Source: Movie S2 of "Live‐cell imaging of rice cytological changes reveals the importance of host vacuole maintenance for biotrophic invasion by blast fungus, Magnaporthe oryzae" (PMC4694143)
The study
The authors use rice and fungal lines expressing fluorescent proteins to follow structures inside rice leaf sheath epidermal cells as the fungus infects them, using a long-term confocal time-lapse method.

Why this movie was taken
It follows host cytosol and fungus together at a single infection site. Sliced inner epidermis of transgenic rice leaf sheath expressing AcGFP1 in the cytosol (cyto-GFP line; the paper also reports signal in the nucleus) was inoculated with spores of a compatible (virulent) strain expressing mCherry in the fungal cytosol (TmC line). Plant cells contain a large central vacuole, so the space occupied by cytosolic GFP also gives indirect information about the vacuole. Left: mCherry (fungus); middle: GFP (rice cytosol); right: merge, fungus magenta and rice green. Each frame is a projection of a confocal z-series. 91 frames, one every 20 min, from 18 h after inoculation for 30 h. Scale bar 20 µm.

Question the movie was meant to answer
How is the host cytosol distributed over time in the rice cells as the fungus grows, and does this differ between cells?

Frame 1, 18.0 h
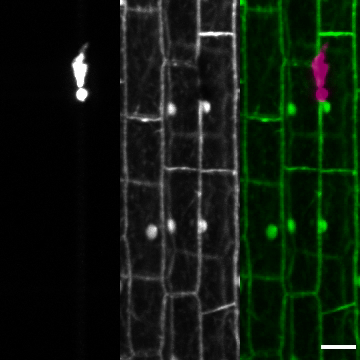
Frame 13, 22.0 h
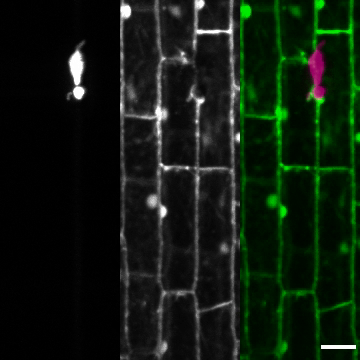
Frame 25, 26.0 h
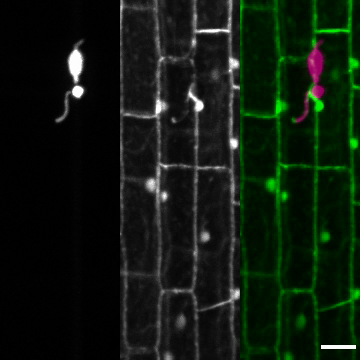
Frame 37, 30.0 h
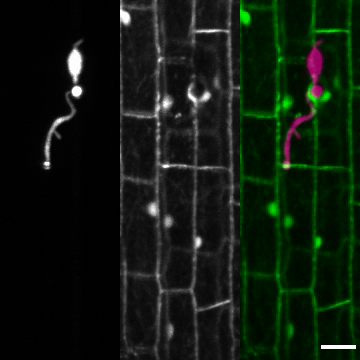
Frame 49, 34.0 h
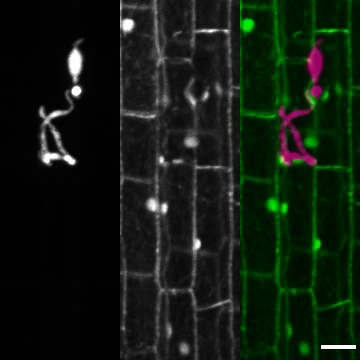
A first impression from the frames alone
Nuclei of several uninvaded cells appear to converge on the infection site together about 1 h after the hypha becomes visible, then withdraw. Seen: between 22.0 and 23.0 h, bright nuclei in the cells below (left file, second cell, lower right cell) shift roughly 20-30 µm toward the infected cell. Over the same hour, bodies in the cells above (left and middle files) come down toward it, one resting on its upper end wall. Nuclei also appear along the far-right wall. By 24.0-25.7 h most have moved away again, while cell walls stay in register, so a field shift does not explain it. The notes treated each nucleus as roaming independently. Established: nuclei of attacked plant cells often move to penetration sites. Inference: a short-lived signal crossing several cells (calcium, ROS, mechanical, plasmodesmatal) could recruit nuclei in cells the fungus has not touched. Chance coincidence, a focus change that brightens nuclei, or a response to the slicing wound remain possible.

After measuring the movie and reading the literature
Neighbouring cells' nuclei gather briefly around infection
At one infection site, the nuclei of six of nine nearby positions followed in rice cells the fungus had not entered came closest to it within about an hour of each other and most then left, but a second recording did not repeat this and its cause is untested.

First, what is missing: no mock-inoculated series, no second site with the same result, and the one other usable movie (S3) came out negative. Cause and mechanism are untested.

Plant nuclei often move to a point of attack. The first reader proposed that nuclei of cells the fungus had not entered gather around the infected cell and then leave. At this site the movement is real. After registration the walls hold still, while 6 of 9 bodies that could be followed come closest at frames 16-18 (about 23.0-23.7 h). In the three complete tracks the approaches are 42, 31 and 25 µm, and in all three this is the nearest point of frames 1-57. Nuclei above come down while those below go up, so drift or focus is a poor explanation. Bright bodies above the cell rise from 0.6 to 3.3 per frame and fall to 0.7. The hypha is first visible at frame 12 (21.7 h), so the peak follows by 1.3-2 h.

The exceptions matter. Two far-right bodies peak later, at about frames 21-25, and the bottom nucleus is still approaching at frame 24. One of the three complete tracks first moved away. By frame 24 four of the six had withdrawn; two were still nearer than at the start, and the left one returned only by frame 39.

Timing is better than random shifts (p = 0.008-0.02) or phase-randomised tracks (0.0004-0.0095), but these are three hand-linked tracks and a window chosen by eye. Two of two uninvaded complete tracks approach again at 35-36 h, as hyphae enter the second cell; the second-cell nucleus also moves, but its cell is then being invaded.

In Movie S3, 0 of 6 nuclei are closest after the hypha appears at frame 11; three peak at frames 8-10 and three at 6-7, and synchrony is no better than chance (p = 0.17). The similar clock time of its upper nuclei leaves room for a general burst of motility from slicing, mounting or time of day. Movie S5 has no usable nuclei.

The passages read in the source paper do not mention nuclear travel; Figure 5A shows the 23 h still without comment. The nearest opened paper, PMC4892720, concerns the nucleus of the attacked cell. What would be new is the approach in several uninvaded cells.

My reading: observed at one site; a response to penetration is the leading explanation at about 45%; a signal between cells cannot be judged here. Mock sheaths, more sites and 2-5 min intervals would decide.

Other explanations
1. Chance overlap of roaming nuclei, about 25%. For: nuclei wander 2-4 µm per 20 min at all times, 3 of 9 bodies do not fit, Movie S3 negative, window chosen by eye. Against: p = 0.0004-0.02 on 3 tracks, and the burst of bodies above the cell.
2. General burst of motility (time of day, mounting, slicing wound, laser) that only looks convergent, about 25%. For: steps rise in all 3 complete tracks, one first moved away, and Movie S3's three upper nuclei are closest at 21.5-22.5 h, a similar time after inoculation but before its hypha shows. Against: opposite directions above and below the site; second approach at 35-36 h.
3. Each cell senses the fungus directly rather than through a relay: inside the best explanation, not separable here.
4. Focus or drift, under 3%: walls registered, movement lateral and opposed.
5. Wrong linking across 20-min gaps, about 5%: largest step 42 px, but one nucleus was seen per cell.

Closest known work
Nearest: PMC4892720 (passages opened), barley RACB needed to position the nucleus near powdery mildew attack, described as cell-autonomous. Same: nucleus goes to a fungal site. Differs: the attacked cell itself. Left as new, if it repeats: a near-simultaneous, reversible approach in several uninvaded cells.
PMC2435237 (passages opened): touch brings nucleus and cytoplasm to the contact point and the nucleus returns when the stimulus ends; cites Gross 1993 in parsley. Same: reversible. Differs: touched cell only.
PMC4802709 (passages opened): rice blast cell death imaging; notes effectors move into adjoining uninvaded cells. No nuclear movement in the passages read.
PMC11621553 (passages opened): cortical cells beside an infected root hair show priming and nuclear calcium spiking. Same: neighbours respond. Differs: symbiosis, no approach and withdrawal in the passages read.
PMC8137707 (abstract opening only): epidermal chloroplasts move in response to appressoria.
From memory, not checked: older plant work on nuclei migrating toward wounds in nearby cells.

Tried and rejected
Field shift and focus change as the cause. Opening-based detection merged nuclei with walls, replaced by difference-of-Gaussian detection with hand linking. Movie S3 synchrony, six tracks: p = 0.17 all, 0.23 upper, 0.39 lower; low power, 14 frames at 30 min. Movie S5: no usable nuclei. Not run: a blinded or automatic re-linking of tracks, and a formal test of inward movement against motility in any direction. Literature searches found no report of this in uninvaded cells; they cover only openly licensed titles and abstracts.

